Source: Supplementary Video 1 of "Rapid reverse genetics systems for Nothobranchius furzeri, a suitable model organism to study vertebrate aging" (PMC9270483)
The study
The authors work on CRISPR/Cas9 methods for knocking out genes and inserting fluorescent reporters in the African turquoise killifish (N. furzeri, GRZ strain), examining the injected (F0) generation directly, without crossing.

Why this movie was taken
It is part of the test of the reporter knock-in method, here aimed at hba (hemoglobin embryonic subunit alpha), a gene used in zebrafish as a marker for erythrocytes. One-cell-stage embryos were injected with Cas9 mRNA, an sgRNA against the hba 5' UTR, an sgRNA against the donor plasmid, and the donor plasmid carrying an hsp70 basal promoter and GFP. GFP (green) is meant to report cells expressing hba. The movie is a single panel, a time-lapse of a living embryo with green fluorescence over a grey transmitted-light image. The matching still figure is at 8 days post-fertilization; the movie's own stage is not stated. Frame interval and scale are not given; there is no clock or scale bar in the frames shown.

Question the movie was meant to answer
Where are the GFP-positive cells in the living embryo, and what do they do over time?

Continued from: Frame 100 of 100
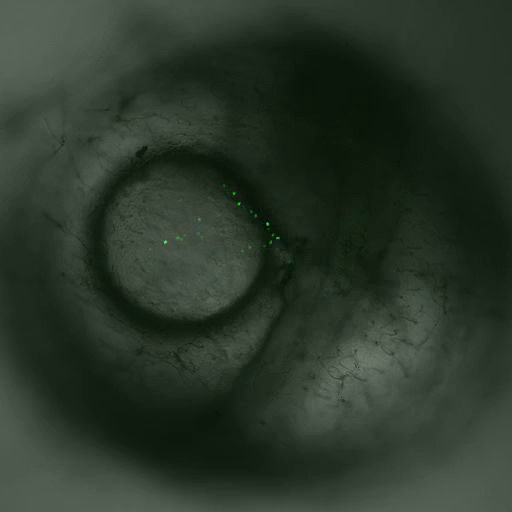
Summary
The embryo circulates primitive erythrocytes through narrow vessels over its yolk, and the hba-targeted GFP reporter makes some of them visible. Labelled cells already line the droplet's edge and a column over it in frame 1. By frame 2 nearly all have changed place while the surroundings stay still, so blood flow carries them. The same paths (edge track, column, oblique row, a fainter vessel linking the column's foot to the junction, and the junction beside the embryo) fill and empty repeatedly through frame 100, as expected of fixed vessels whose walls are unresolved. Labelled cells come in uneven batches, probably mixed with unlabelled erythrocytes, and the edge track and droplet branches fill independently (frames 37–49, 78–82). In the linking vessel, dim cells move from the junction toward the column's foot, by roughly a tenth of the droplet's width per frame in the clearest case (frames 77–80). Groups at the row's outer end tend to be followed one frame later by groups high in the column (frames 61–62, 76–77, 89–90), so blood probably runs from row to column. No consistent direction can be read along the edge track. The yolk and neighbouring tissue are displaced at frame 9 and again, the opposite way, at frame 97; each time they are almost back in place one frame later, probably after trunk twitches. Circulation persists after both. Real durations are unknown because no frame interval is given.

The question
The movie answers this well for position and partly for behaviour. It clearly shows where the GFP-positive cells are: in and around yolk vessels at the droplet's edge, across the droplet, and at the junction with embryo-side tissue (frames 1, 36, 82, 100). It also clearly shows most of them changing place along fixed paths (frames 1–2, 10–11, 95–96), the behaviour of circulating erythrocytes. Two hold position. Direction is supported for the linking vessel and, from the order of filling, for row to column; direction along the edge and real speeds remain unresolved, and the dark embryo body could hide other labelled cells. Circulation alone does not prove red-cell identity, hba expression or correct insertion; those need a second erythrocyte marker and sequencing of the insertion junctions.

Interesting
First, one GFP-positive spot inside the droplet's rim and another at the junction keep their places from frame 1 to the end, apart from the two tissue movements, when they shift or drop from view, and return afterwards. They could be lodged erythrocytes or fixed cells expressing GFP. I am fairly sure they are stationary, but unsure what they are. Faster imaging with an endothelial and a second erythrocyte marker would tell.

Second, labelled cells arrive in clusters, and branches fill unequally. Mosaic labelling, uneven splitting at junctions or sparse sampling of the heartbeat could cause this. The pattern is clear, the cause is not. High-speed imaging with all erythrocytes stained, in F0 and stable-line embryos, would separate these, and would also show which way blood runs along the droplet's edge.

Third, the yolk and neighbouring tissue deform abruptly at frames 9 and 97, in opposite directions, and recoil within a frame both times. A trunk twitch seems likelier than a yolk-surface contraction, with moderate confidence. Blocking muscle activity with a paralytic that spares the heart should abolish twitches but leave surface contractions.

